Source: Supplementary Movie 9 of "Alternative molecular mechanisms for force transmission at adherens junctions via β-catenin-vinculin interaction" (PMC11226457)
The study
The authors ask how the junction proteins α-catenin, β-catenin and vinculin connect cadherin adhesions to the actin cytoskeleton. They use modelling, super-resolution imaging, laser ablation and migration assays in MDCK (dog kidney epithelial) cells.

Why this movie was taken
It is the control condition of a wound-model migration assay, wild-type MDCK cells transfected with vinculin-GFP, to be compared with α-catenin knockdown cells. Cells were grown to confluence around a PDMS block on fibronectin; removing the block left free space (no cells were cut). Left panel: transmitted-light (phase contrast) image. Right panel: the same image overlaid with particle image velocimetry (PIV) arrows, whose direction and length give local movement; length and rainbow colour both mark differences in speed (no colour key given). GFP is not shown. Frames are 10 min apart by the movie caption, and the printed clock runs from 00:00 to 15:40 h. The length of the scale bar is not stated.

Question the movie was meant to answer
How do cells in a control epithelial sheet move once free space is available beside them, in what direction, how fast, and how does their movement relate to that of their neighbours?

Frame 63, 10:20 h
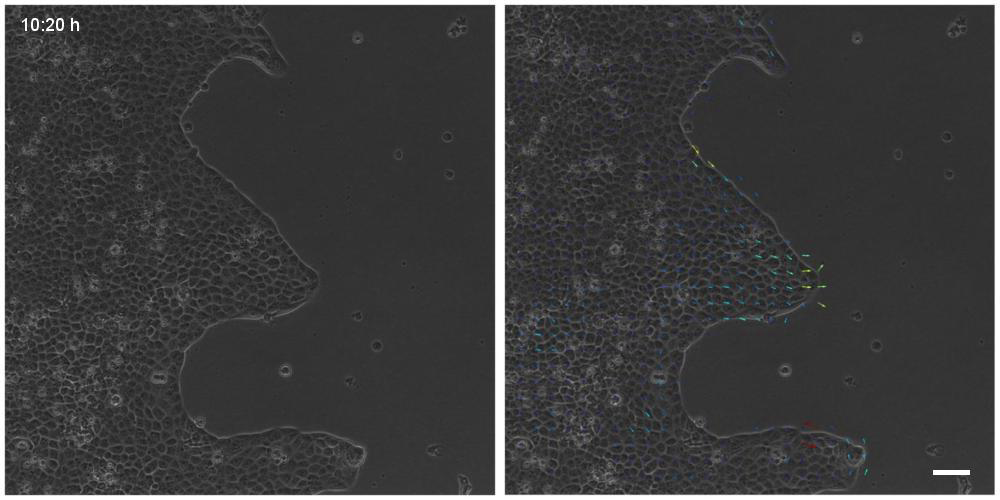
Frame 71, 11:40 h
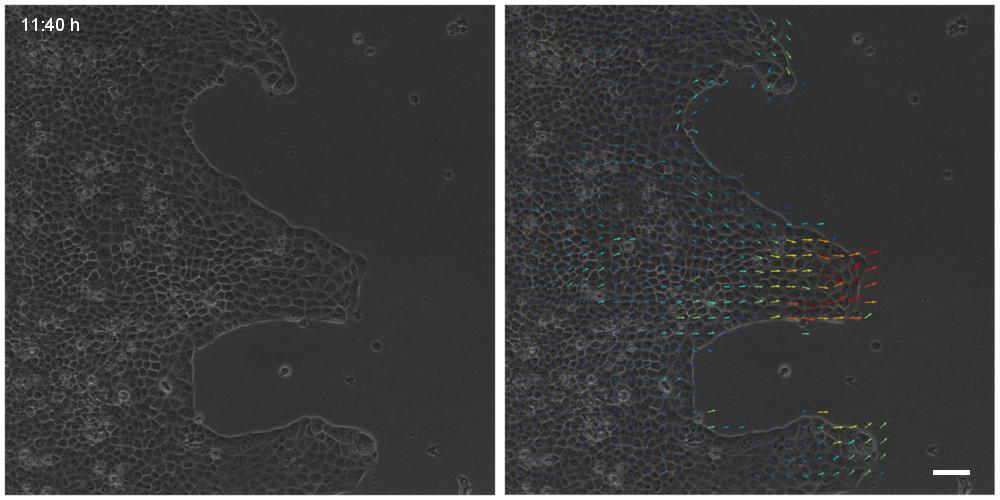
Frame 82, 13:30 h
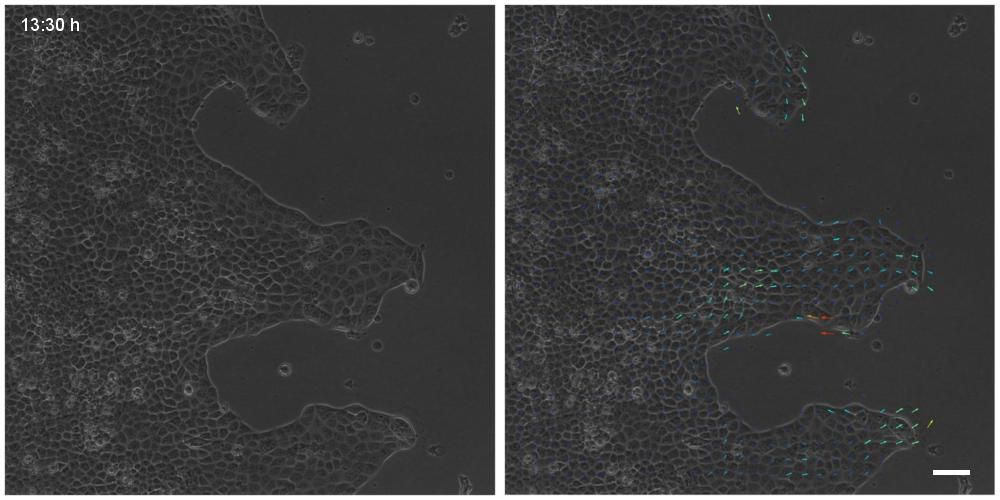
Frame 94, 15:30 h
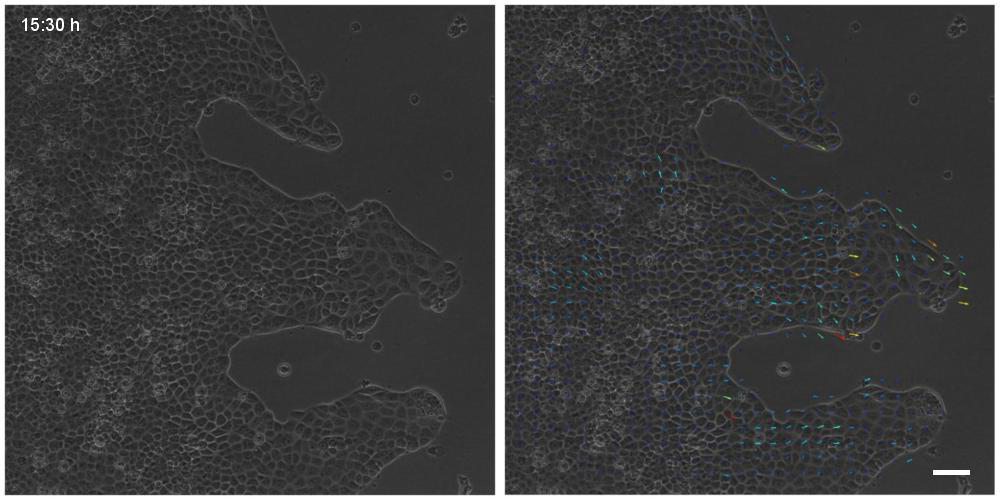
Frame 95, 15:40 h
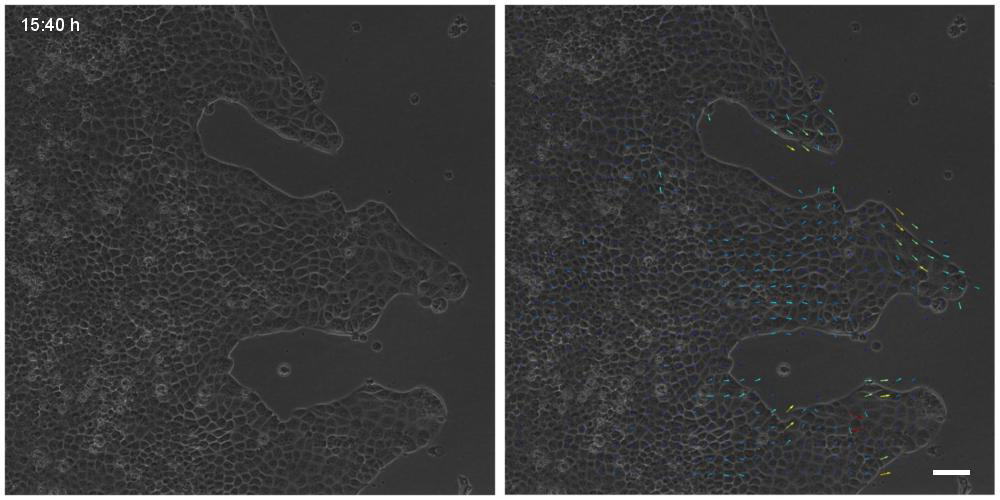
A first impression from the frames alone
Fast motion travels rearward through the finger faster than the cells themselves move, in two successive pulses. Frames: in the first pulse, fast vectors sit at the front at 11:10, reach many rows by 11:30-11:40, fill front and shaft at 12:00, and are strong in the shaft at 12:50 as the front slows. In the second, they occupy the head at 14:10 and the shaft at 14:40, while the tip is slower, then spread to the base and bay margin by 15:10. By my earlier estimate motion reached rows about eight cell widths back in about 40 min, whereas tips move at about three cell widths per hour at most, so a state of motion is relayed instead of cells carrying it. Known: velocity, strain and ERK waves occur in spreading MDCK sheets. Inference: cells may be stretched as the front outruns the shaft and compacted as the shaft catches up, an inchworm-like cycle. Elastic tension relay, stretch-triggered ERK activation and successive crawling would predict different lags and different sensitivity to alpha-catenin loss.

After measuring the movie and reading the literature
Bursts of speed run backward through cell fingers
In one finger of migrating kidney cells, two bursts of forward speed were passed rearward from row to row, so that cells near the front sped up before cells behind them while all kept moving forward; only about half of the other bursts examined showed this order.

Two limits come first. The movie does not show that the second burst starts at the tip, and tip-first order is not the rule: by a strict test 4 of 8 bursts in this movie pass, 2 of 5 in Movie 11 and 3 of 8 testable bursts in the alpha-catenin knockdown movie.

As the sheet spreads it forms fingers. The reader claimed that fast motion passes rearward through the middle finger twice, faster than the cells travel. I measured motion independently, removed stage jitter and followed material points, so cells entering a fast zone could not pass for a wave. Synthetic movies with known delays were read correctly.

The first burst is a real relay. Cells in the head accelerate at frame 66 and cells about nine rows back at frame 73. The lag grows by about one frame per cell row, some 1.7 times the speed of the fastest cells. A short-window method along the head gives a faster relay, so no single speed should be quoted. Seen from the dish, the edge of fast motion retreats no faster than the fastest cells advance; 'faster than the cells' holds only within the tissue. One half-rise test was inconclusive.

The second burst also passes from head to shaft, peaking at frame 87.4 and then 90.8, rearward in 5 of 5 sampled rows, at about ten times cell speed. The tip is early in only 3 of 5 rows, so the head or lower margin may be its source.

Across the whole front of this movie, deeper cells lag the edge by 1, 3 and 4 frames at 32, 48 and 64 px, and distant pairings show no such order; beyond that the correlation is weak. The top finger gave no ordered burst, and one Movie 11 burst was simultaneous. My earlier idea that the relay needs alpha-catenin is therefore dropped.

The inchworm idea is partly supported in this one finger: segments stretch about twofold, but only the head shortens later, by about 14%. A frictional tug, ERK relay and successive crawling remain untested.

The paper pools this experiment into direction and speed roses (Fig. 4i-j; Table 7) and reports no wave in the parts I read. Backward velocity waves in MDCK sheets are established (PMC5990758; PMC4109844). What remains is a well-timed example inside one finger: ordinary in kind.

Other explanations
1. Jitter, drift or PIV artefact: under 3% (null pairs r<=0.11).
2. Stationary fast zone entered by cells: about 5%; the zone retreats in lab coordinates and lags persist in material coordinates.
3. Simultaneous towing: excluded for pulse 1, but fits Movie 11's burst at frame 88. A frictional or viscoelastic tug that produces delays is not excluded.
4. Stretch-triggered ERK/EGFR relay, and 5. successive crawling into opened space: both fit and cannot be separated here (no reporter, no force map, no inhibitor).
6. Pulse 2 begins in the head or at the lower bay margin rather than the tip: about 40%; margin arrows are strong at frames 82-88 and the tip is early in only 3 of 5 rows.
7. Chance order among irregular bursts: plausible for individual bursts elsewhere (9 of 21 pass overall), unlikely for pulse 1.

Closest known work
PMC5990758 (Tlili 2018, opened), nearest: backward velocity waves from the front in MDCK strips, opposite to cell motion, damped by lamellipodia inhibition; it also describes the two-period backward wave of Serra-Picamal. Same: front-to-rear relay. Differs: 1D strips with mitomycin; here a spontaneous finger.
PMC4109844 (Zaritsky 2014, opened): pulse-like backward waves of acceleration and stretching from wound edges, MDCK included. Differs: averaged along the edge, emphasis on HGF/SF.
PMC6110746 (Vishwakarma 2018, opened): limited territory of followers behind a leader; no travelling pulse in the passages read.
PMC7235313, PMC7892579, PMC8548211: search results only, not opened.
Left as new: only the row-by-row timing of two bursts inside one spontaneous finger.

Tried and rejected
Alpha-catenin dependence: came out against (4 of 8 control, 2 of 5 Movie 11, 3 of 8 knockdown bursts), despite the weaker pooled knockdown lags in a check. Tip origin of pulse 2: not established. Tip-first order as a general rule: 9 of 21 testable bursts. Strict inchworm cycle: only partial recoil in the head. Lower finger's visible slow burst at frame 83: lags rise to 3 frames at 60 px but CI spans zero (-0.65 to 0.70), so not counted. Cannot be run here: ERK or EGFR inhibition, traction force microscopy, replicate fingers.

